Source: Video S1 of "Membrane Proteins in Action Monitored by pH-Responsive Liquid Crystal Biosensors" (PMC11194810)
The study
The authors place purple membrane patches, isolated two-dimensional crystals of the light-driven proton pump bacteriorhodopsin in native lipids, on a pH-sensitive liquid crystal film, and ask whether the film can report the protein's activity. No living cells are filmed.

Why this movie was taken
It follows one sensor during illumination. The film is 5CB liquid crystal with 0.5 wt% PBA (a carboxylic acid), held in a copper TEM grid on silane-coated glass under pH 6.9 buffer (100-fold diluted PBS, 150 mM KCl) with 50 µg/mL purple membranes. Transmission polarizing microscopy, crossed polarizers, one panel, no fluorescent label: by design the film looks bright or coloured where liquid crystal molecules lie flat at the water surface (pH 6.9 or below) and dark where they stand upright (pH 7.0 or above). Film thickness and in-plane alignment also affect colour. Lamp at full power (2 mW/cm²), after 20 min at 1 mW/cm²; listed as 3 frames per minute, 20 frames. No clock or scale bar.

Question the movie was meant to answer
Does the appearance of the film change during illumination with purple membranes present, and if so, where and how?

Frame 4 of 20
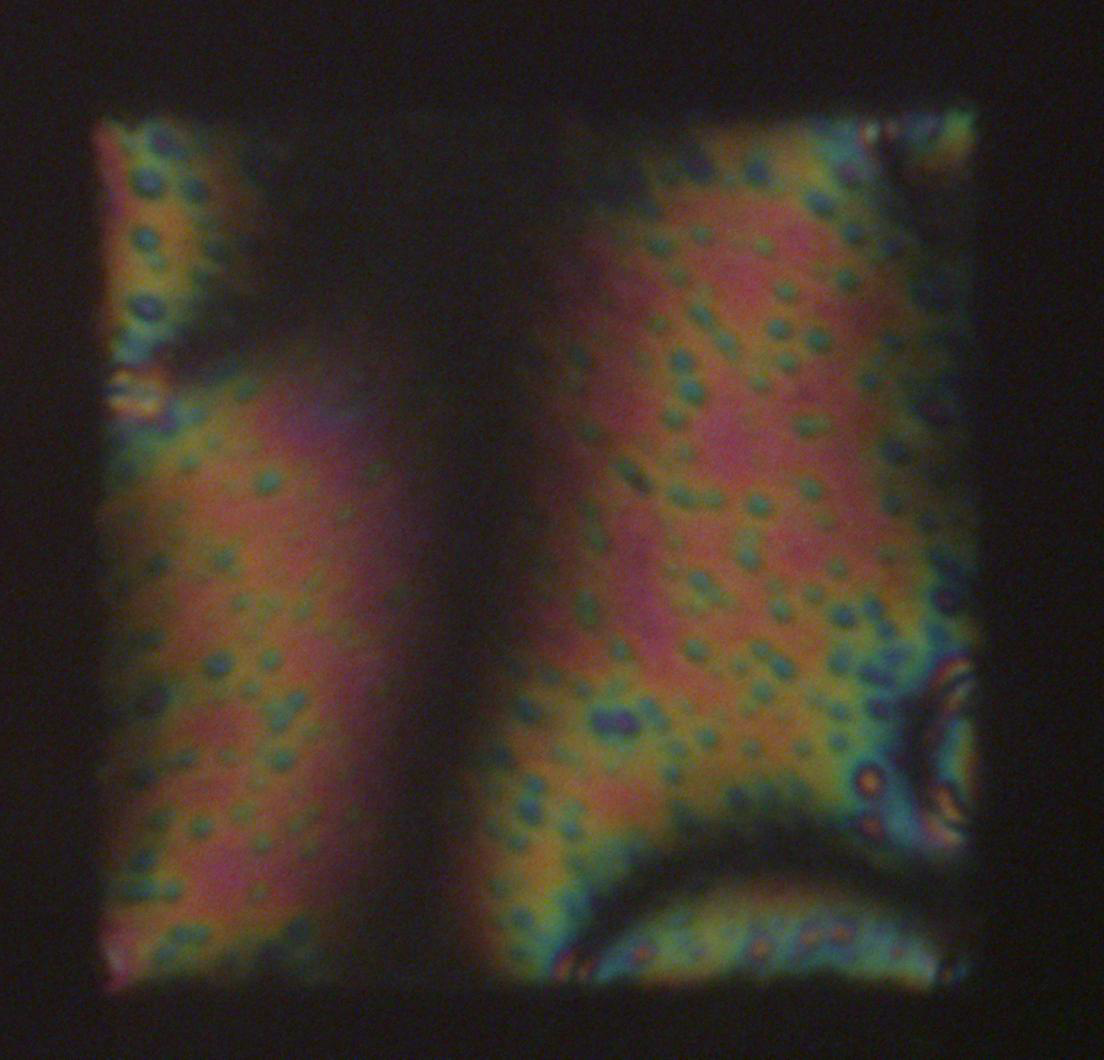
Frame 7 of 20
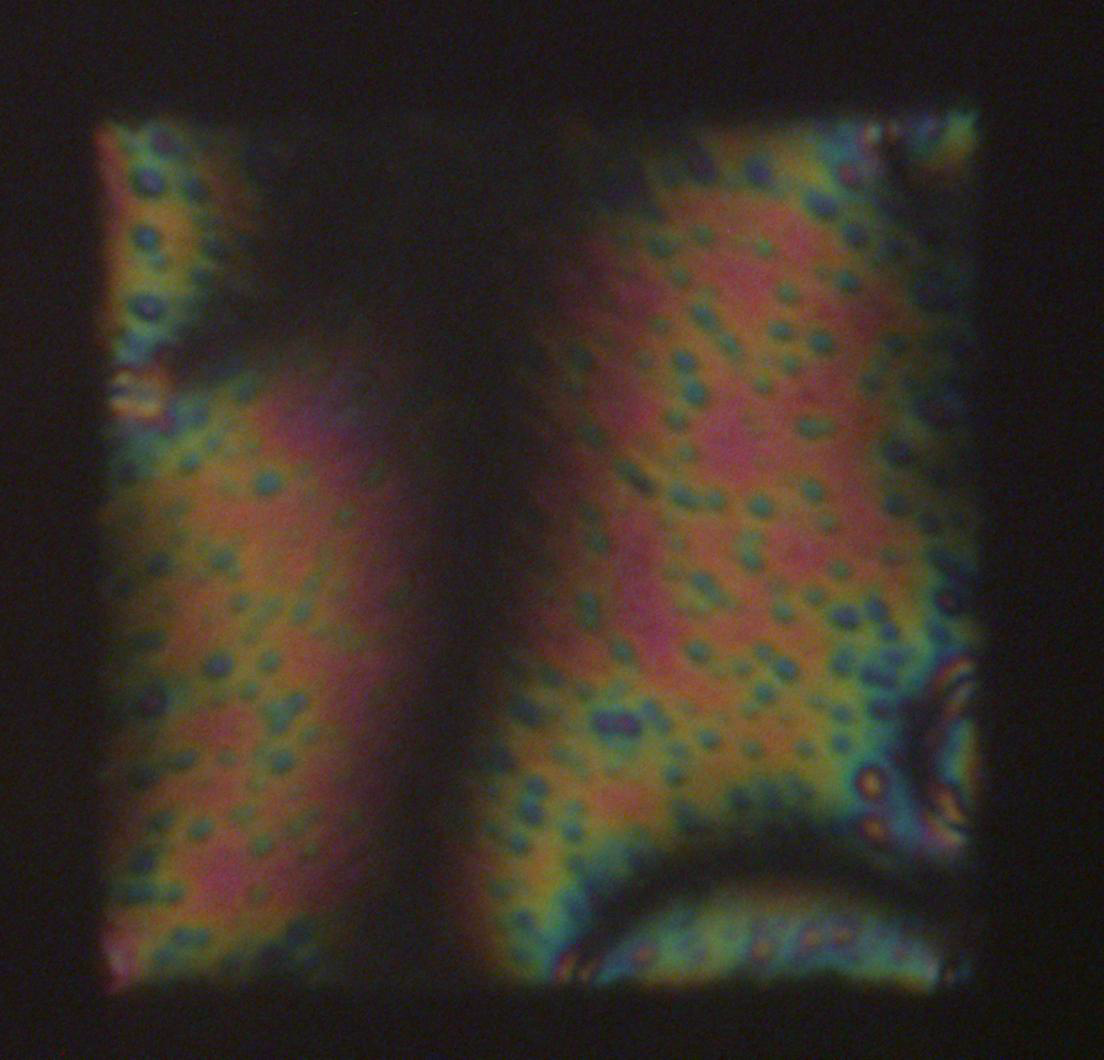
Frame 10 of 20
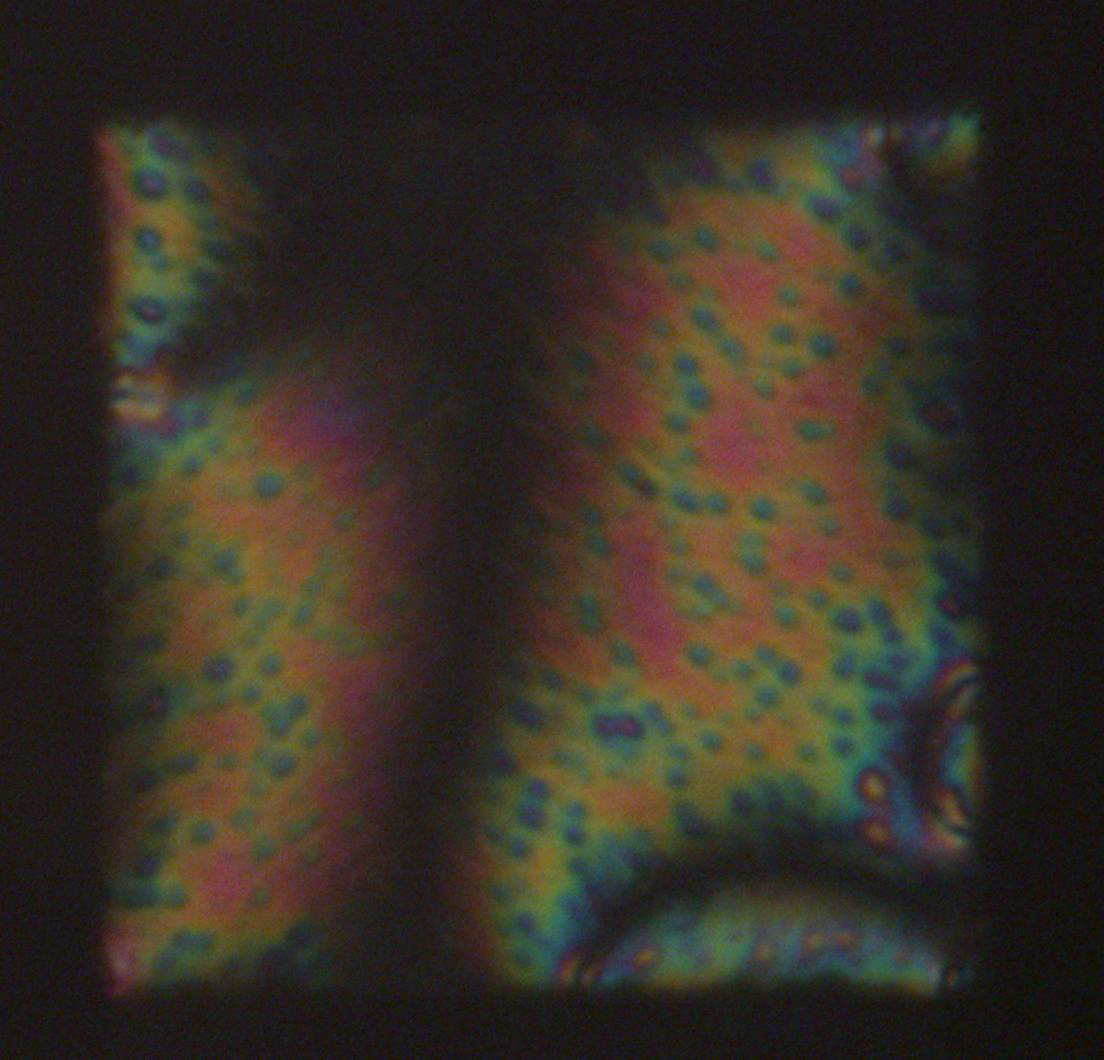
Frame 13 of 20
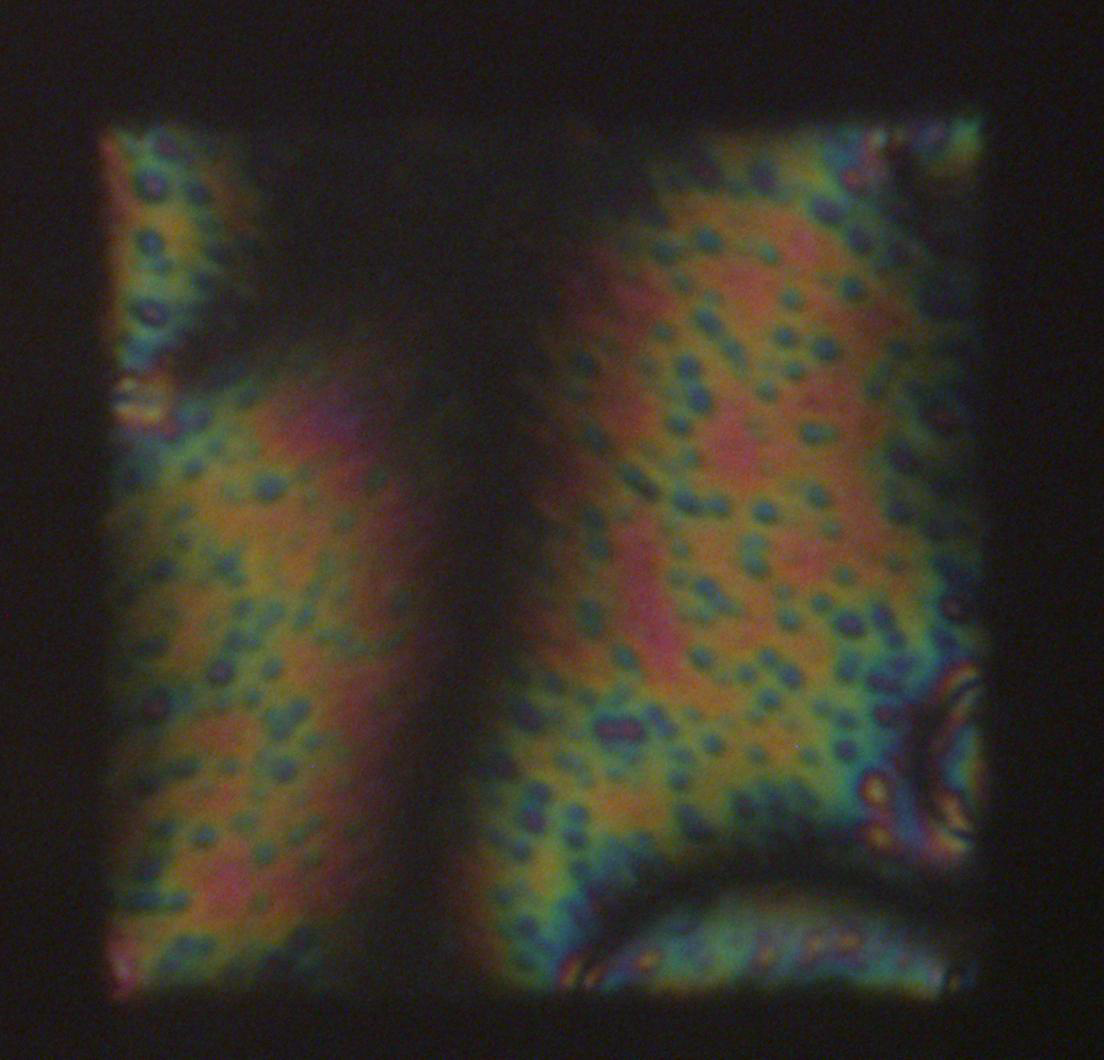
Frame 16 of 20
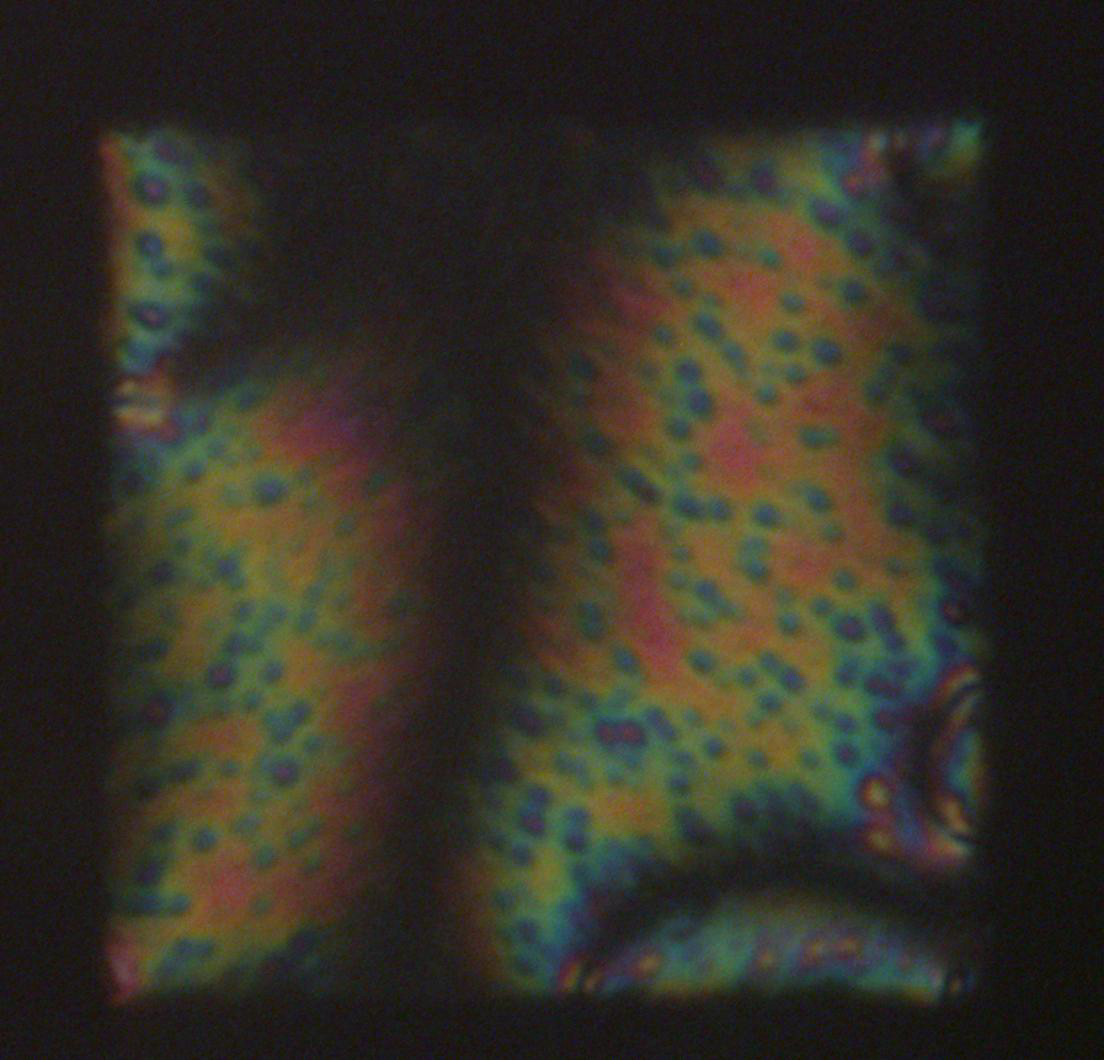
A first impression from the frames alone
Spot-poor film lags, so the background change may spread from the spots. Seen: by frame 20 most film between spots has moved along the colour series, but a narrow, fairly sharp strip and a few small patches with almost no spots keep the earlier, higher-retardance order. The strip narrows as its surroundings advance. Inference: if each spot is a source of proton loss from PBA, or of lipid spreading over the interface, film far from any source should tilt upright last. Uniform warming would not by itself follow spot density. The strip may instead have begun with higher retardance (thicker film or less tilt) and simply be that much behind. In that case, both the lag and the lack of spots could come from film geometry.

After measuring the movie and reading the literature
Spot-poor film lags early, then nearly keeps pace
In the one film square tested, film close to the purple-membrane spots changed colour faster than film far from them early in the movie, but late in the movie the two rates could no longer be told apart by most measures, so the lagging pink strip is mostly an early head start for its surroundings.

Purple membrane patches on this acid-doped liquid crystal film appear as dark spots, and the film between them also drifts toward lower retardance, meaning more upright molecules. The first reader saw that a pink strip with few spots keeps its early colour longest, and proposed that the background change spreads from the spots.

What cannot be settled here comes first. There is no light-off interval, inactive pump, thickness map or colour calibration for this hole. When colour at the same moment is included, distance to spots has no detectable effect in any window, and local spot density adds nothing. Only one hole was tested, and its two domains are not independent samples.

The strip is real. It falls from about 1034 to 954 nm on a simulated colour scale and narrows from 94 to 32 px. The other two places fail: the small patch changed about as much as ordinary film, and the upper-left tip could not be read.

Splitting the movie in time is most informative. With spots masked, near film changed faster than far film in frames 1-7 (7.0 against 4.2 nm/frame on the right, 9.5 against 6.2 on the left). In frames 13-20 the rates were 6.2 against 6.1 and 7.0 against 6.7, with slopes including zero. A red/green ratio broadly agrees. About 77% of the strip's final offset from its flank is there in frame 1, and the two then run parallel from frame 12. The strip looks mainly like a leftover of an early difference.

Evenness is not complete. Far-minus-near contrast still grew after frame 10, from 73 to 94 nm on the right and 83 to 94 on the left. At matched hue, near film remained faster late. On the left, distance to the first-frame spots gives no gradient, or a reversed one. Continued slow spreading is therefore a live rival.

Fixed film thickness alone is unlikely, since the paper's Figure 3c shows the same hole before full-power light with no visible strip. Start colour still explains much of the later pattern.

My reading, at about 50%, is a short-range halo growing mainly early plus a general change. The published controls without membranes or acid show no obvious change, so the general part probably needs both. Elastic smoothing of the liquid crystal could set the halo width; that is inference.

Other movies do not confirm it: S4 has a shallow gradient, S5 none. The paper shows the strip in Figure 3d but does not analyse it. The nearest opened study is a gel system with patch-first, surface-later growth.

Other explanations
A. The signal keeps spreading from spots throughout (about 25%). For: the gradient goes from steep to shallow; contrast grows after frame 10; near film is still faster late at matched hue. Against: far film already moves at 4-6 nm/frame in frames 1-7, density adds nothing, and the plain late slopes include zero.
B. The strip simply started with higher retardance (about 20% as the sole cause). For: colour at the same moment absorbs the distance effect in all windows, and 77% of the strip offset exists in frame 1. Against: no strip in Fig 3c, start retardance does not remove the whole-movie slope, and the strip fell less than film of similar start colour in frames 1-13 (12 vs 26-28, then 24 vs 33-40 nm). Frame-1 colour is probably itself shaped by the spots, so this control can hide a real effect.
C. Lipid spreading from the patches (about 3%). Against: membranes on film without PBA cause no change.
D. Heating, drift, exposure or colour-scale artefact (about 2%). Against: the border outside the grid stays at 25.7-26.6 counts, log(R/G) broadly agrees, and the no-membrane control is unchanged to the eye.

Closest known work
PMC11966745 (passages opened): purple membrane patches under green light grow gel fibres first on the patches, then across the surface, which the authors attribute to proton diffusion. Same: local response first, general response later, same pump. Differs: gel and AFM, acidification, no rate-versus-distance measurement. What is left as new: only the distance-and-time measurement in a liquid crystal film, in one hole.
PMC11194810 (source, opened): local spots and a diffusion remark, no spatial analysis.
PMC9658472 (search abstract only): simulated continuous planar-tilted-homeotropic anchoring with rising amphiphile coverage; no patches.
Searches in checks found no distance analysis in such films.

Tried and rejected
Single whole-movie regression: significant, but mixes early and late and shares noise with the start value; the slope halves with independent-noise values. Distance to frame-1 spots in the left domain shows no fall with distance (138 to 151 nm) and reverses at matched start colour (112 near, 151 far), against the halo reading there; distance to final spots gives the expected sign. Colour-matched rates: remove or blur the distance effect, but condition on a variable the spots probably affect; late hue-matched rates go against full evenness. Strip against film of similar start colour: slower in frames 1-13, close in 13-20 (38 vs 42-43 nm), but its window residuals are not extreme. Local density: no effect after start colour. Upper-left tip: scale wraps. The 10.7 nm/frame far bin in frames 16-20, unmasked and sparse, was not used. Fig 3c and Fig 5 colours were judged by eye, since figure files were not in the sandbox.

